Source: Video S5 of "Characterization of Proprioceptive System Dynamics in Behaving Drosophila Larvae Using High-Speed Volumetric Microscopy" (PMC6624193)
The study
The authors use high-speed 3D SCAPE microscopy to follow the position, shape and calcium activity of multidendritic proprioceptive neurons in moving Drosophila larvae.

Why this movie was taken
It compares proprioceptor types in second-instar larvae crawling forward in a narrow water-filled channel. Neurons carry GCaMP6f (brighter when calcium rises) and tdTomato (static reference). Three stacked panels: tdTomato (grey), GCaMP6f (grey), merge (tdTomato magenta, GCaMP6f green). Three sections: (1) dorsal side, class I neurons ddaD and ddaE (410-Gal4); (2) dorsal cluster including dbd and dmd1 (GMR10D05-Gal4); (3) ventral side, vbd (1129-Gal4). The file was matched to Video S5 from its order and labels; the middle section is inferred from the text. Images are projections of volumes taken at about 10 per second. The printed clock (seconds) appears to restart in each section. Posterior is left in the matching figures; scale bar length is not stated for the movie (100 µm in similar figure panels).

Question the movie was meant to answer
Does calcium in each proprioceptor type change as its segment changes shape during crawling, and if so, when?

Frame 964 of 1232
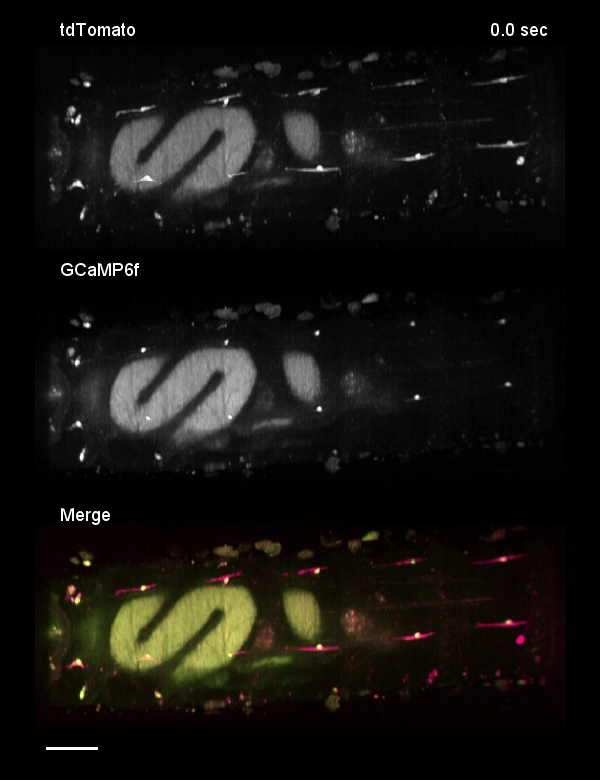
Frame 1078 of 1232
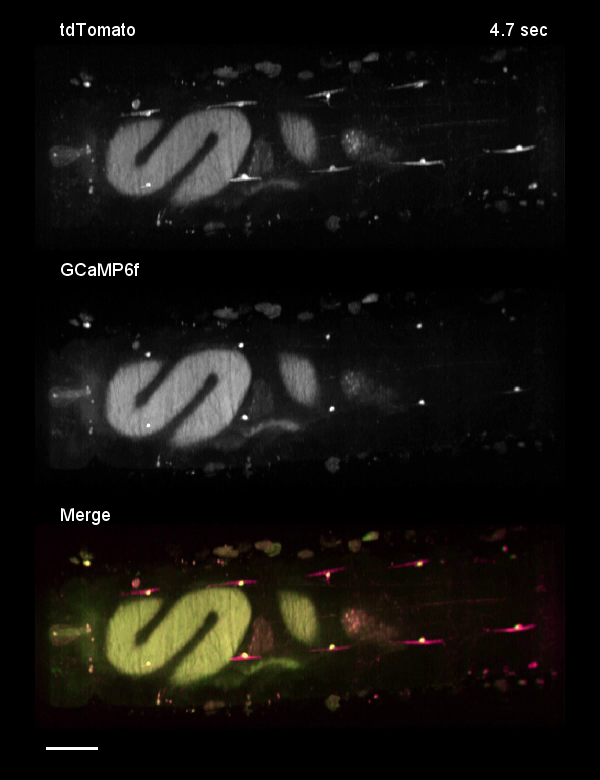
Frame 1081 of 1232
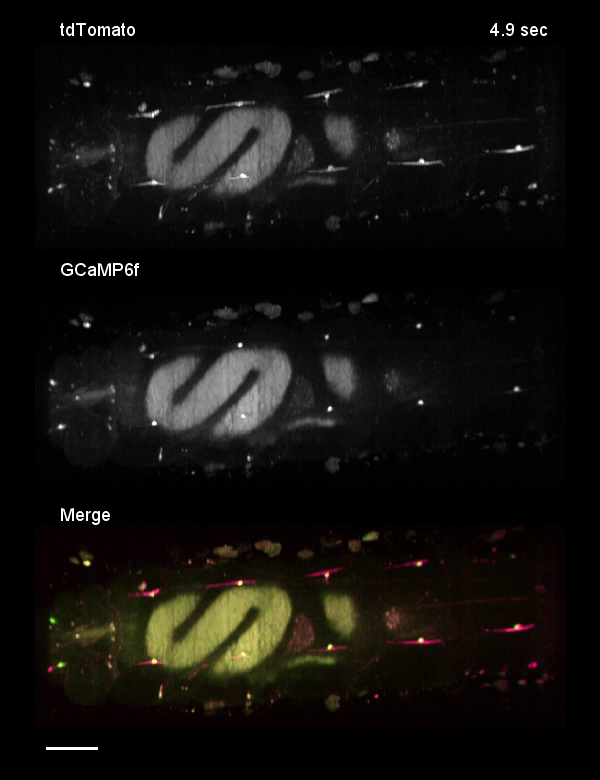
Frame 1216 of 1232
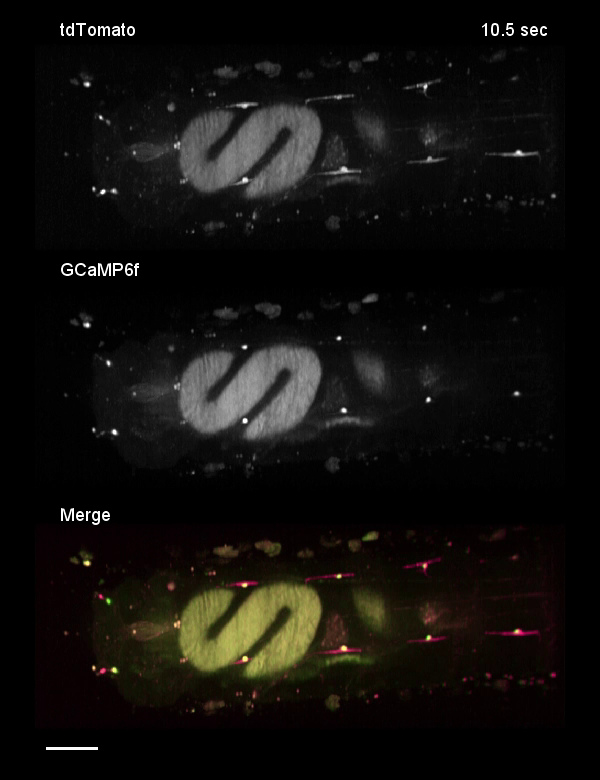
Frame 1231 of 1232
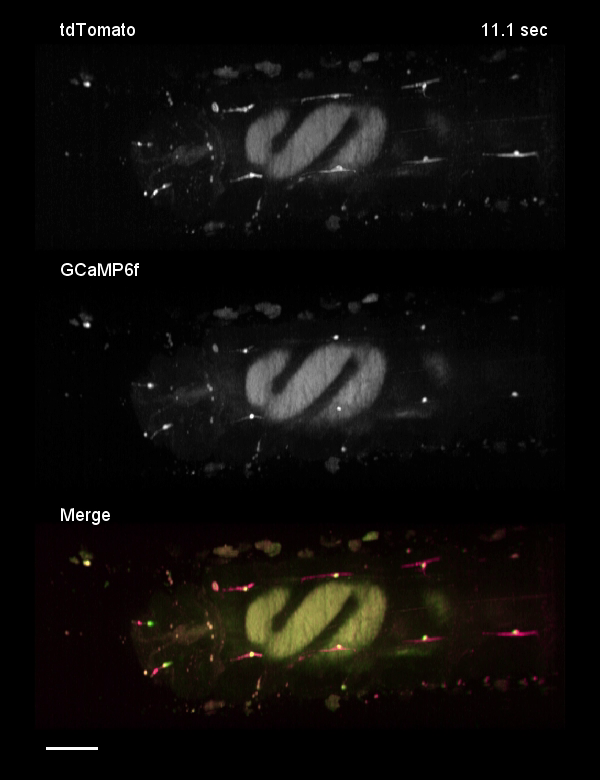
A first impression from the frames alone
Vbd folds in a fixed, mirror-symmetric direction, with the soma at the apex toward the ventral midline. Seen: in compressed segments the two arms fold about the soma, and in both rows the apex appears to point toward the midline, not randomly inward or outward. The arms become GCaMP6f-rich in this shape. Inference: a tether or muscle contact near the soma, or converging arm ends, makes the cell a hinge that turns axial shortening into bending. That would help explain why a bipolar neuron prefers shortening while bipolar dbd prefers stretch. The notes record folding but not its direction.

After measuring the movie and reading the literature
A belly sensory neuron usually bends one way
In one crawling fly larva, a two-armed sensory neuron on the belly bent with its cell body toward the midline in 9 of 10 shortening events in one row of cells, but in only 3 of 8 in the other row, so a mirror-image rule is not established.

The tests that would decide this claim, 3D tracing corrected for body roll and a second larva, could not be run: only projections of one recording exist here. Video S4 ends with the same recording as Video S5, at higher resolution and with a side view.

Bipolar vbd neurons lie in two rows along the larva's belly. The first reader saw them fold with the soma at an apex toward the ventral midline in both rows. I tracked the cells and fitted each arm without the soma.

In the lower row the bend is real and consistent. In 9 of 10 shortening events, from about six cells, the shortest frames bend medially by more than 15 degrees; the tenth reaches 12. Stretched cells are straight, and the main movie agrees. Cells followed through two waves take similar shapes. Exceptions exist: track 67 is near zero when short, and up to 6% of main-movie frames in one length class bend the other way.

The upper row does not establish a mirror image. Only 3 of 8 events, from about two posterior cells, bend medially by more than 15 degrees; five stay at 0-7. None bends clearly the other way. Some cells are lost before full compression, and the animal appears rolled (inference), so real bends may be hidden.

The side view shows bending in depth, but inconsistently: the soma is superficial in 7 of 10 lower-row events and deep in 3. On a curved wall a movement in depth can project toward the midline on both sides, so this rival stays open.

The cause is untested. Buckling of an asymmetric rod fits the lower row, where the soma lies medially at rest in 15 of 15 tracks. It fits the upper row poorly: clearly bending tracks 4 and 5 have almost no offset, and cells with large offsets bend little. Muscle or cuticle folds moving the arm ends could do the same. Nothing shows a tether.

The calcium link is also untested. Arm GCaMP rises with shortening in both rows, including the upper row where projected bend stays small; in the lower row, length relates to it more than bend does, although some relation to bend remains. These are display values. The paper says dbd also folds yet peaks in stretch, so folding alone is not enough.

The source paper reports vbd folding and pictures one lower-row cell with this apex (Figure 3I, S2C). In the passages read it does not state direction or symmetry. What is left as new is a count: lower row 9 of 10, upper row 3 of 8, in one larva.

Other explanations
1) Projection of movement in depth on a curved, rolled body wall (0.3). On a curved wall an inward movement of the apex would project toward the midline on both sides, so opposite image directions in the two posterior rows do not exclude it. AGAINST: the lower-row soma was superficial, not deep, in 7 of 10 side views; FOR: 3 of 10 the other way, and the anterior upper row lies near the image edge, suggesting roll. Roll could equally hide real upper-row bends.
2) Passive displacement of arm ends by muscle bulges or cuticle folds, soma near-stationary (0.3). FOR: soma itself moved medially in only 6 of 10 lower events, not in 2, and laterally in 2 (11, 44), where bending is still seen. Body motion is not removed. Needs muscle label.
3) Soma bulge read as a fold: rejected as sole cause, arms alone were fitted.
4) Gut pressure: unlikely as sole cause; cells away from the bright gut loop also bend (tracks 8, 27).
5) Calcium follows shortening whatever the bend direction (favoured, untested causally). Upper arm ratio rises with bend near 0 (rank correlation with bend 0.06, with length -0.27). Lower: bend 0.41, length -0.49; partial bend 0.16, partial length -0.34 (frames not independent, some link to bend remains in the lower row).

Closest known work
Nearest: PMC6624193 (opened; the source). Same recording, vbd folding and calcium in contraction, apex visible in one cell. Left as new: only the count of direction over events (lower 9 of 10, upper 3 of 8).
PMC7837678 (opened, passages): vpda branches bend in contraction, curvature model and dendritic calcium; different neuron, no side preference tested in passages read.
PMC10410283 (opened, passages): vbd as contraction-sensing, central synapses; no fold geometry in the matched passages.
PMC4506125 (keyword read returned no match; abstract only): dbd stretch responses.
He et al. 2019 (TMC, direction selectivity) is cited by these papers but was not found and not read; it may hold related data.

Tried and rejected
Automatic side-view angle: inconsistent, not used to claim depth direction. First side-view crop was at the wrong height, redone. dbd contrast: arms hidden by bright neighbours, could not be compared. Calibrated calcium not attempted (display values, bright gut). Non-vbd blobs excluded. Fully compressed cells often break up or have arms too short to fit. My earlier argument that opposite directions in the two rows exclude a depth artefact was wrong for a curved wall and is withdrawn; the earlier statement that soma offset supports the cause is weakened by the upper row.

